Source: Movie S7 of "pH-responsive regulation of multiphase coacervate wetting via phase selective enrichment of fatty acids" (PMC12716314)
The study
The authors make cell-free, two-phase coacervate droplets as models of biomolecular condensates and synthetic cells. The inner phase is PDDA/PAA (two oppositely charged polymers) and the outer phase is DEAE-dextran/PAA. They add a fatty acid, linolenic acid, and test how it and the surrounding pH affect the droplets.

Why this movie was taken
It is part of the test of whether a chemical signal released by other particles can act on a droplet population. Four Ba-alginate microgel beads containing urease (about 650 µm across, about 3.1 mm apart) were placed at the edges of the viewing area, among droplets with 2.5 mM linolenic acid and 4 mM urea, starting at pH 8.3. Urease converts urea into ammonia and carbon dioxide, which raises the local pH. Single brightfield panel, so no colour reports a marker. The "100 X" label is playback speed (100 times real time), not magnification. No clock is printed; the scale-bar label is too small to read with confidence.

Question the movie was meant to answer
Does the appearance of the droplets change over time, and if so, where and when across the field?

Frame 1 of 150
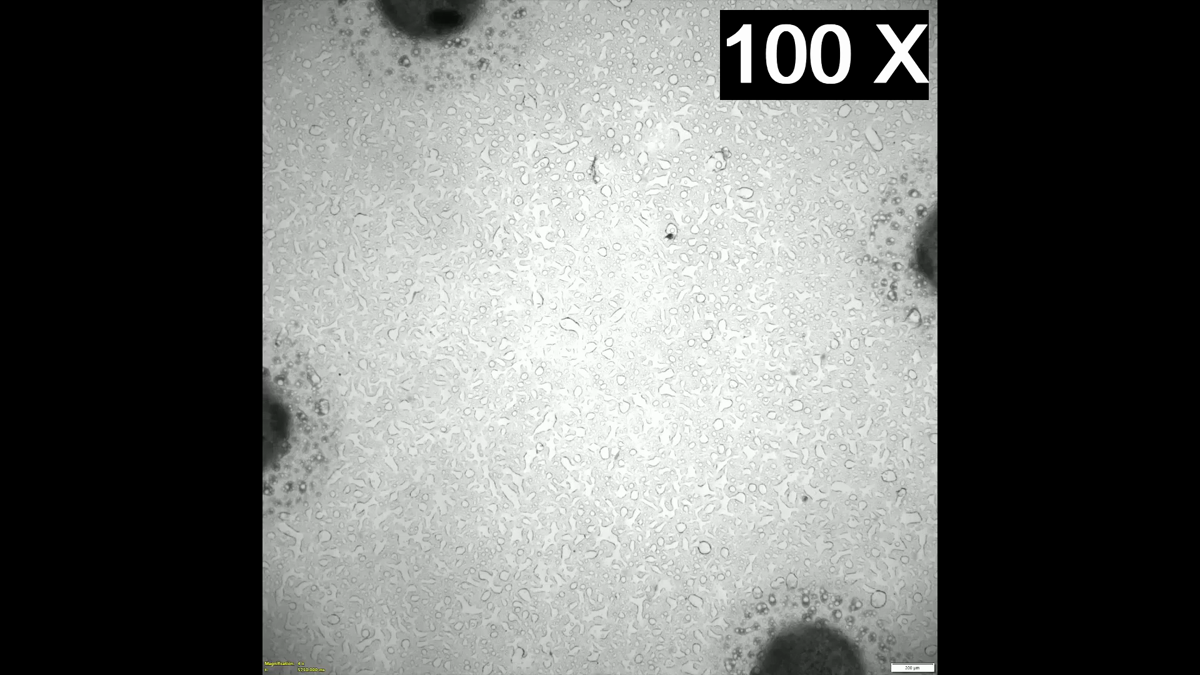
This is a cell-free model of a condensate population receiving a diffusing chemical signal. Each droplet is meant to hold a PDDA/PAA core within a DEAE-dextran/PAA phase, and droplet shape depends on the balance of tensions between these phases, the surrounding water and the glass. Linolenic acid links that balance to pH. Fatty acid assemblies typically have an apparent pKa around 8–9, so at pH 8.3 the acid is probably a mixture of protonated and carboxylate forms, and the carboxylates can bind the cationic polymers. Raising the pH would ionise more acid and also strip charge from DEAE-dextran, while PDDA stays cationic. The four beads are the signal source: their urease makes ammonia, which should spread outward and raise the pH nearest the beads first.

At this moment many droplets are not spherical. Angular, elongated and branched domains fill much of the field, suggesting low interfacial tension or spreading on the glass, while rounder pale droplets are mixed in, especially between the upper and right-hand beads. Around every bead, within roughly half a bead diameter, droplets are already rounder and darker, some with bright centres. This could be an early urease response, but barium leaking from the alginate, or droplets lying at another height beside the bead, could also explain it. Outward spread of this zone would favour a diffusing signal.

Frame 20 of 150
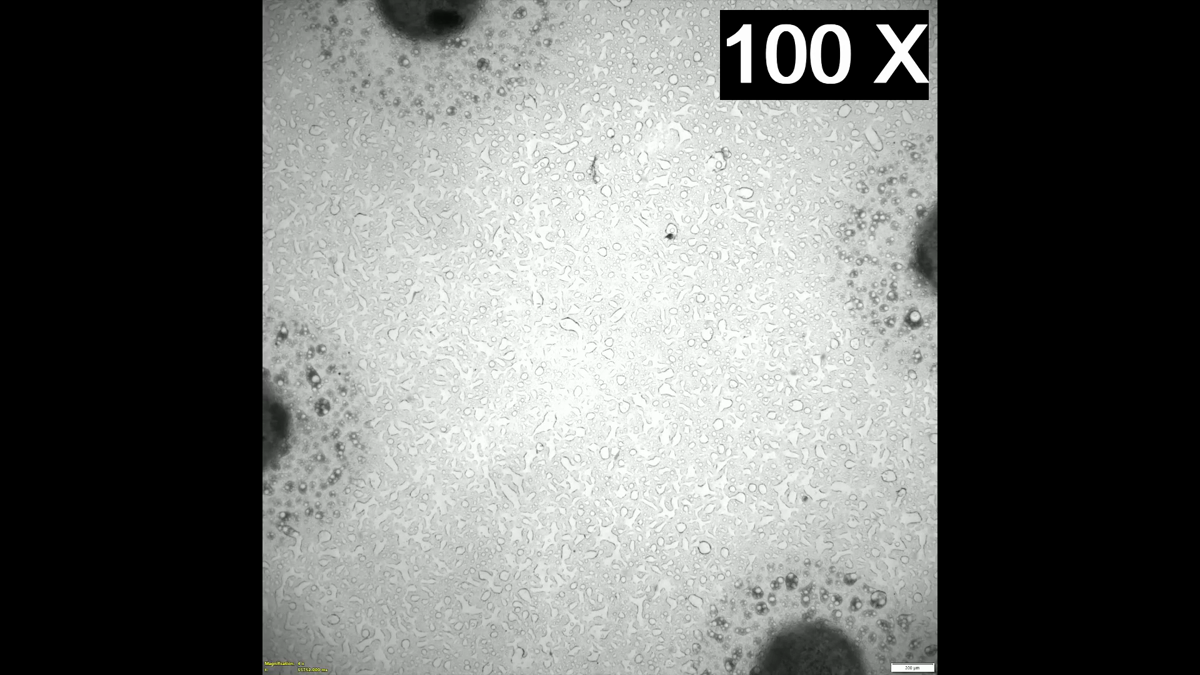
The bead-borne signal is converting the droplet population from the outside in. Over about 60 s the zone of rounder, darker droplets around each bead has advanced by roughly a fifth to a quarter of a bead diameter, while the central population keeps its pale, mostly branched domains. Droplets change where they sit: beside the left-hand bead, a large pale domain became dark with several bright lobes, and a large droplet by the right-hand bead gained a dark surround around a round, bright centre. This weakens my earlier idea that the halo is only droplets at another height, and favours something diffusing out, probably urease-made ammonia.

The dark, grainy surround is probably the outer phase filling with vacuoles, small watery inclusions that scatter light; the study's caption describes vacuolisation of the outer phase. In the study's processed fluorescence movie of this field, the round bright compartments mostly coincide with PDDA/PAA, so a dark surround with a bright centre reads as a vacuolated DEAE-dextran/PAA phase around its core. Rising pH would weaken polymer binding in that phase and expel water. In a bead-free movie from the same study, basic buffer alone produces such inclusions, so barium is not required, though it could contribute here. The fairly sharp edge suggests a threshold.

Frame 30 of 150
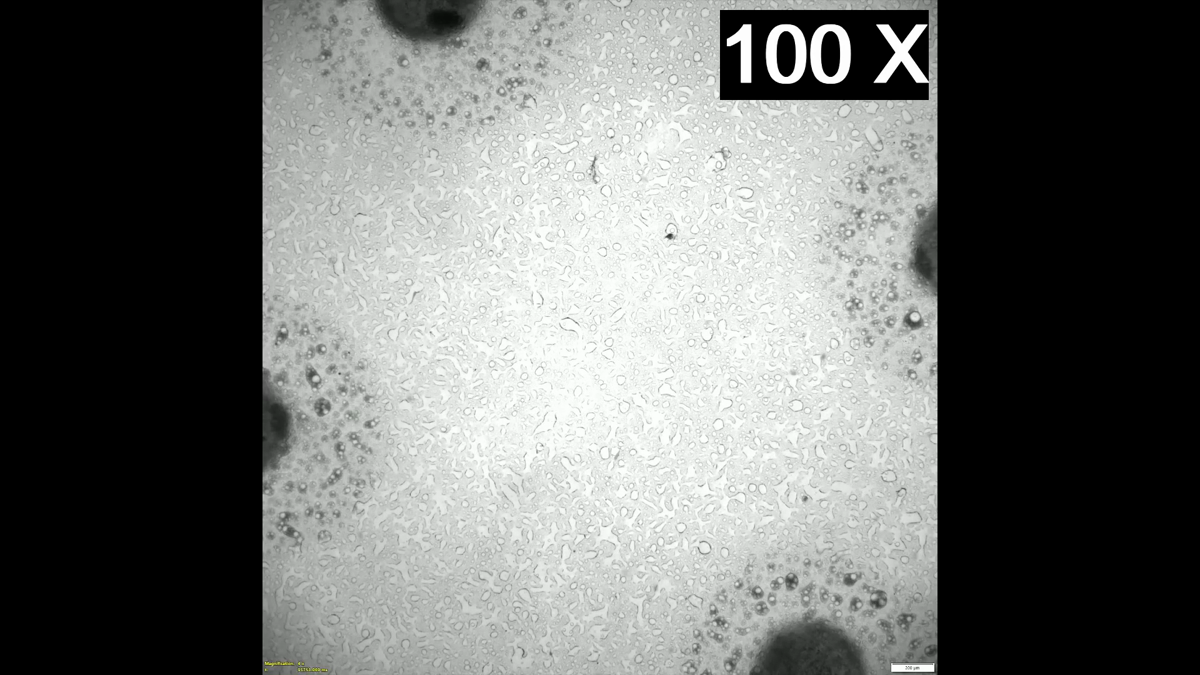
The signal keeps recruiting droplets at the rim of each zone, and converted droplets hold their new state. Around all four beads the boundary has moved outward by roughly another tenth of a bead diameter in about 30 s, while the central population remains pale and mostly branched. The similar advance around each bead fits four sources releasing the same diffusible signal, still most likely ammonia, though barium is not excluded.

Below the left-hand bead, an elongated pale domain darkened along its length and now holds a row of bright lobes, yet largely kept its outline. A rounded neighbour just beyond it is only beginning to turn grey and textured. Internal reorganisation can therefore precede full rounding. Probably the outer phase vacuolates first, which outlines PDDA/PAA compartments that were hard to see before; the row of lobes would then be several cores sharing one outer phase. Behind the front, the large multi-lobed droplet still has separate lobes, so any merging of these compartments is slow compared with the darkening itself.

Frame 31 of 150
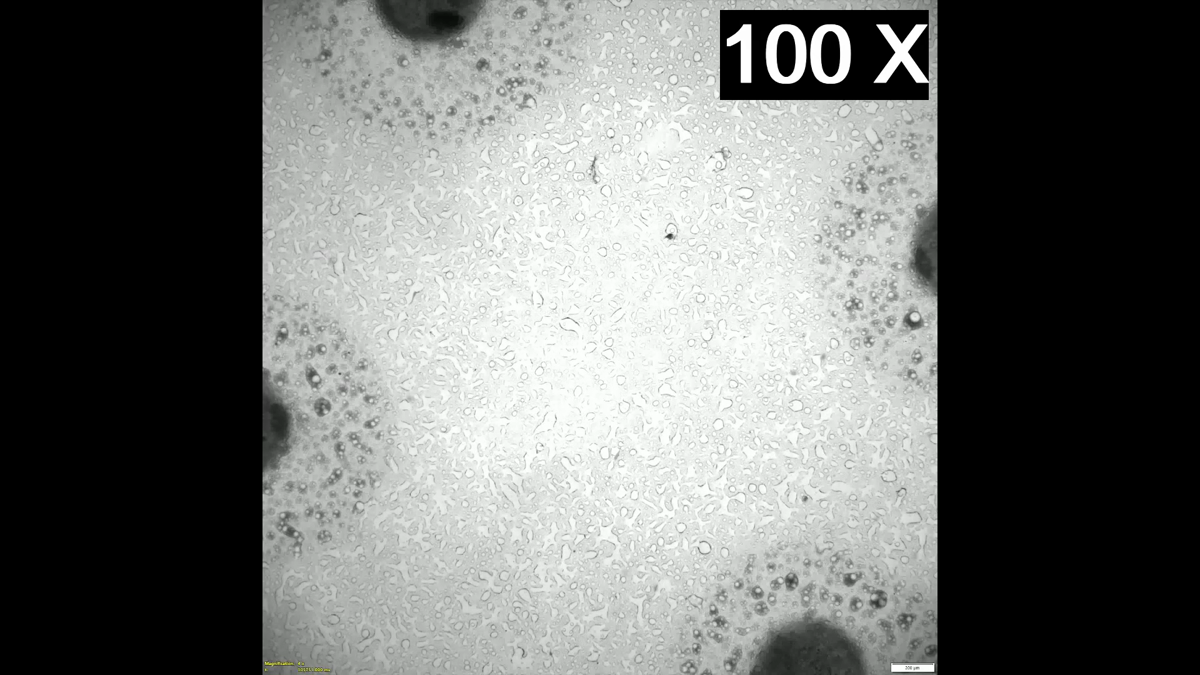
The signal has reached at most another droplet-wide shell around each bead in this 10 s step, and droplets already at the rim continue to change. Below the left-hand bead, the rounded droplet that was only turning grey is now darker, with more distinct bright compartments. The tail of its elongated neighbour, still pale and thin a frame ago, now darkens and holds small bright lobes, so conversion travelled along this one domain from the part already switched. That favours a local chemical threshold crossing the droplet over an all-at-once collapse. The picture as a whole also sharpens slightly in this step, so part of the added contrast may not be chemical.

At the outer rim of the left-hand zone, a few pale, irregular domains have become grey and textured while staying irregular, which supports vacuolisation of the outer phase before rounding. Probably water separates out inside the polymer phase faster than the viscous domains can relax their shape. Droplets closer to the bead keep their separate lobes, and the central population shows no clear change, so the signal there is presumably still below threshold.

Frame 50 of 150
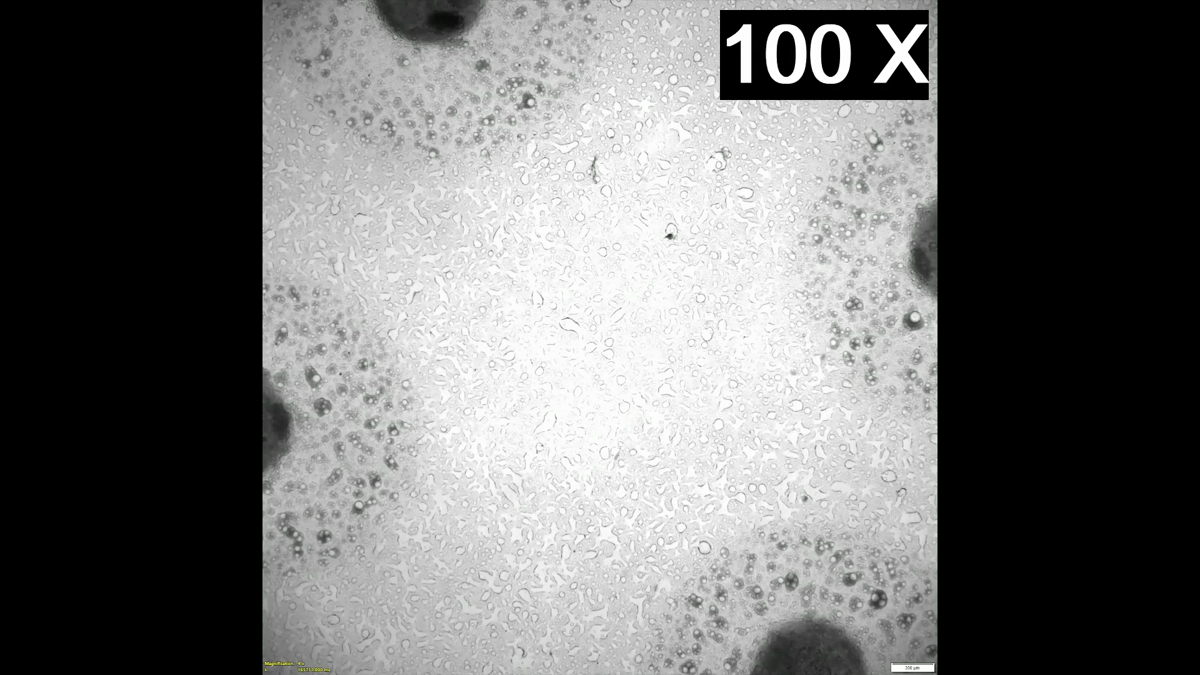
The signal is still recruiting droplets, but around three of the beads its advance is slowing. These zones have gained only about an eighth to a sixth of a bead diameter in 60 s, against roughly a quarter in the first 60 s; the lower bead's zone keeps its earlier, slower pace. Slowing fits a threshold concentration carried outward by diffusion, with the gradient flattening farther from the source and the droplets probably buffering some of the base. It does not separate ammonia from barium.

Conversion of large domains is gradual. Below the left-hand bead, a pale droplet at the rim darkened from its edge over about ten frames, or 30 s, leaving a dark body around a bright compartment. Vacuolisation probably spreads through bigger domains over tens of seconds rather than all at once. Pale domains at the rims of the upper and right-hand beads also darkened around bright lobes.

Behind the front, the chain of lobes near the left-hand bead persists, so coalescence remains slow. The central population stays pale and spread, presumably below threshold.

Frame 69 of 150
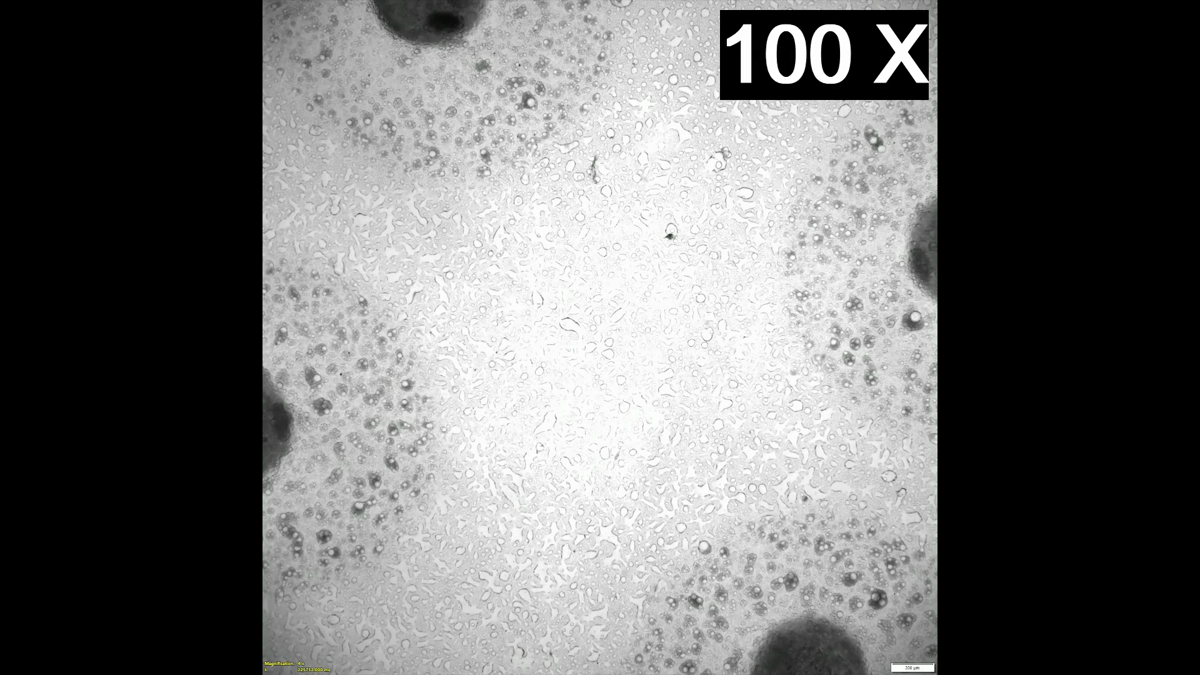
The urease beads are still supplying enough signal to recruit new droplets. Each zone has gained roughly a seventh to a quarter of a bead diameter, most beside the left-hand bead. That is close to the previous 19 frames, so the early slowing has not clearly continued, as might be expected if the enzyme keeps replenishing the base. The four zones remain separate, and the central droplets stay angular.

At the left-hand rim, a pale rounded droplet gained a dark surround while keeping a bright centre. Just behind it, the large droplet that had darkened around one bright compartment continued to change, and that compartment shrank to smaller lobes. Crossing the threshold therefore probably starts a longer exchange of fatty acid and polymer between phases, rather than finishing it. Near the lower bead, a large droplet ahead of the main front has only a thicker, textured rim, consistent with conversion from the surface inward. Older lobe chains persist, so coalescence remains slow.

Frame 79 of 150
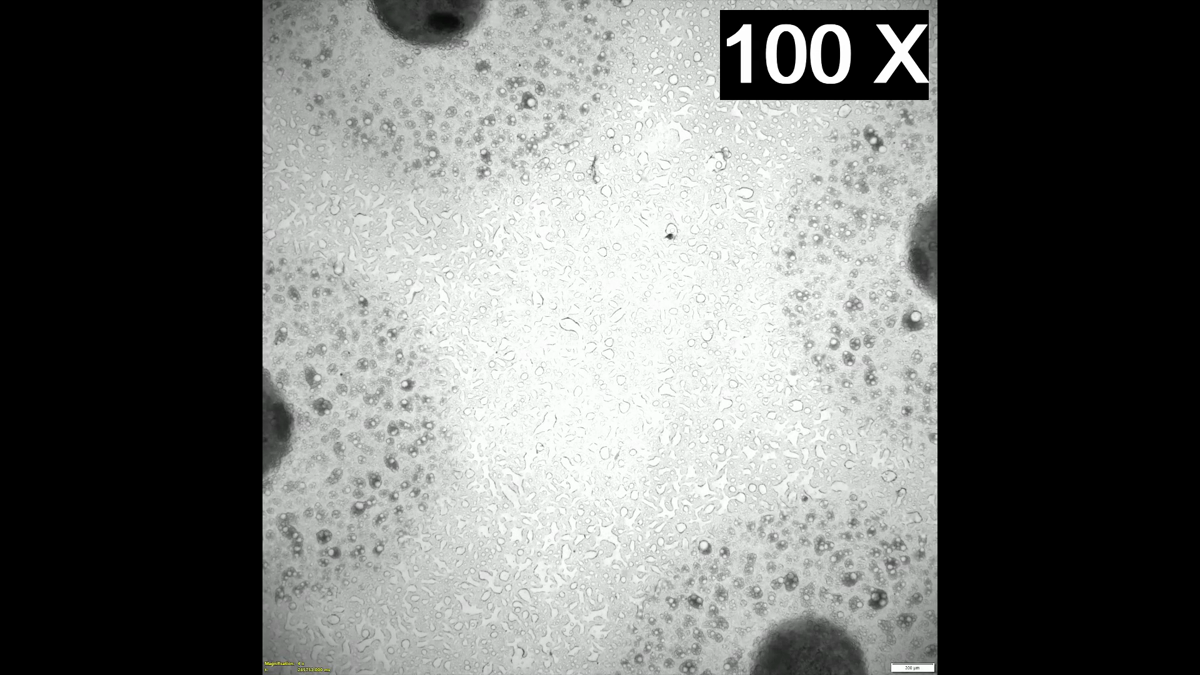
The beads' signal is still recruiting droplets, but over this short interval each zone gains only a thin shell, roughly a tenth of a bead diameter. Given half as many frames, that is too small to show a clear change in pace. Along the upper rim of the left-hand zone, a few small droplets turn grey and grainy, while a larger pale domain among them stays bright. Size therefore probably matters as well as distance, since bigger domains hold more fatty acid and polymer to titrate and rearrange.

Just inside that rim, a droplet with a bright lobe becomes darker and more compact as the lobe fades, further evidence that remodelling continues after the first switch.

Between the left-hand and upper beads the droplets remain branched, and neither zone bulges obviously toward the other. Any overlap of the two signals there is presumably still below threshold. Older multi-lobed droplets largely keep their compartments.

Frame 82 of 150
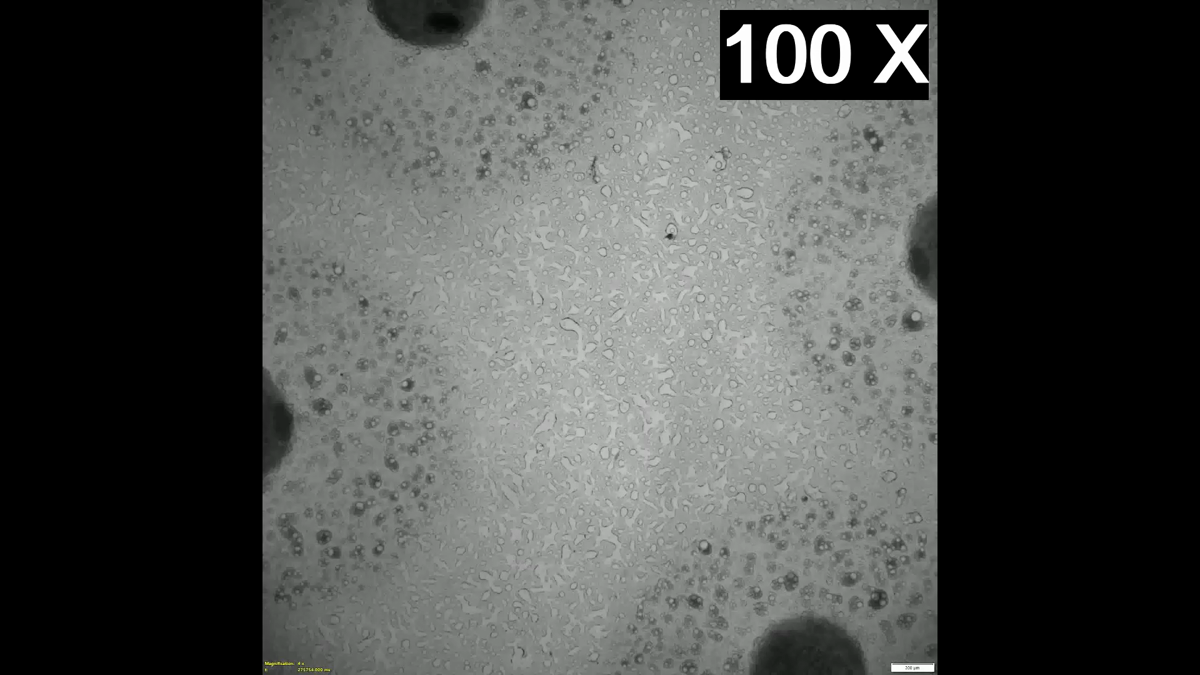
The droplet population did not visibly switch over these roughly 10 s. The whole field, beads and empty medium included, dims in a single step, which points to lamp or exposure. A diffusing base could not reach every droplet at once, so only a droplet's contrast with its surroundings can report conversion here.

The lower exposure does strengthen one conclusion. Much of the centre had been close to saturated, and its droplets now show clearly as pale domains, many angular or branched and some rounded, without dark bodies or internal lobes, like those just outside each converted zone. The centre therefore probably remains below the signal threshold, with its outer phase not yet vacuolated and its polymers and linolenic acid still in the spread arrangement.

Around the right-hand bead, the converted droplets keep the same lobes and the boundary stays within about one droplet of its earlier position, so any advance is too small to resolve here.

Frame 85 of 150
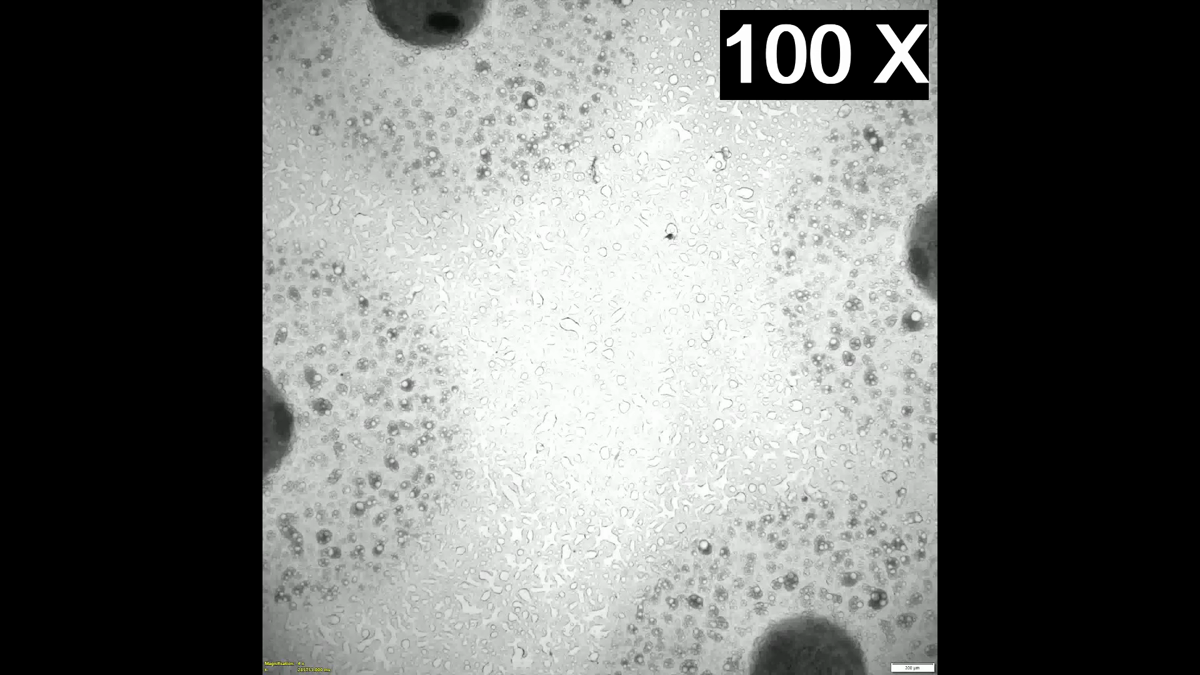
The droplet population shows no clear new conversion over these roughly 10 s. The whole field, beads included, has brightened again, so the dimming was a temporary exposure change. Beside the right-hand bead, the large droplet keeps its dark body and single round bright compartment, the multi-lobed droplets keep their lobes, and the rim passes through the same droplets. The pale domains beyond it keep their shapes where saturation does not hide them.

The time stamp reads about 286 s, so a still front over 10 s is not evidence that the signal has stopped. The left-hand zone reaches about 1.4 bead diameters, or 0.8–0.9 mm, from its bead. That is about how far a small solute diffuses in water in this time, so diffusion could account for the spread without droplets relaying the signal. Barium diffuses only somewhat more slowly than ammonia, and the signal's start before recording is unknown, so distance alone cannot tell them apart.

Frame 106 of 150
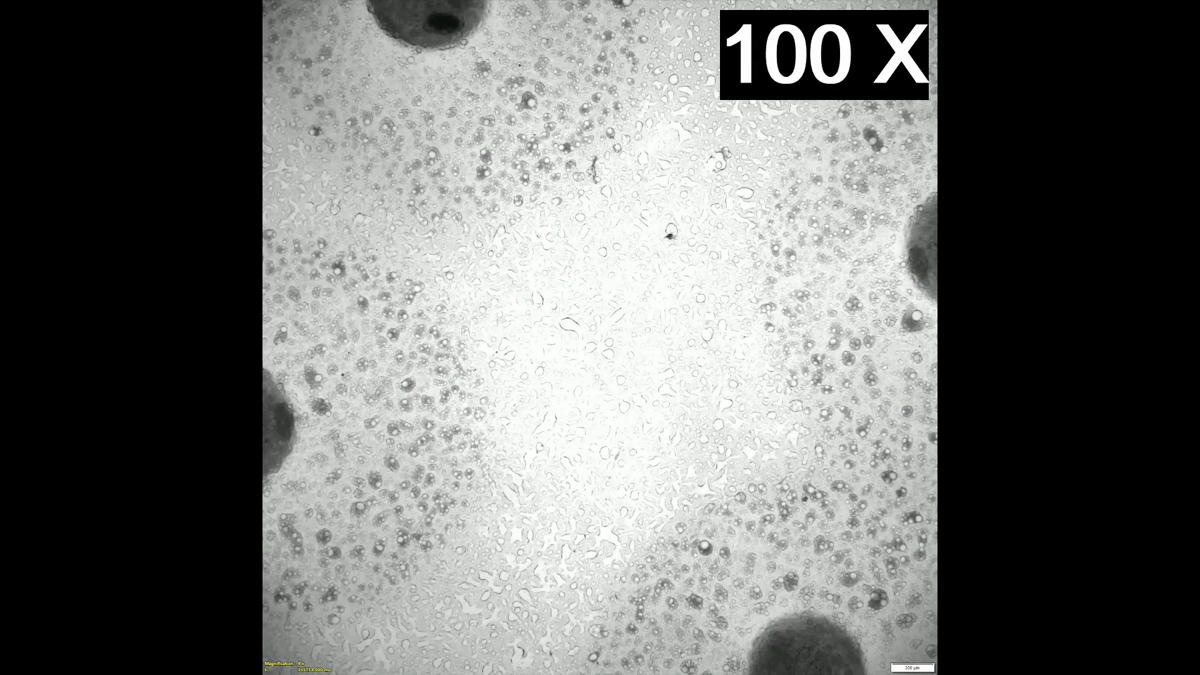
The signals from neighbouring beads now reach the same droplets. The right-hand and lower zones have joined along the field edge, converting most of the pale gap between them. These two beads are the closest pair, so their signals would be expected to meet first and probably add together. The other fronts gained roughly a fifth of a bead diameter, so any local boost here is modest.

In that gap, a large pale droplet first thickened its dark rim, then over about ten frames became a dark body around a bright compartment. This supports conversion from the surface inward, with polymer and fatty acid rearrangement slower than signal arrival.

In the narrowing strip between the left-hand and upper beads, many branched domains now look shorter and rounder while still pale. Shape relaxation can therefore apparently precede darkening, so my earlier order of internal reorganisation first is not universal. The central population remains angular and pale, presumably below threshold.

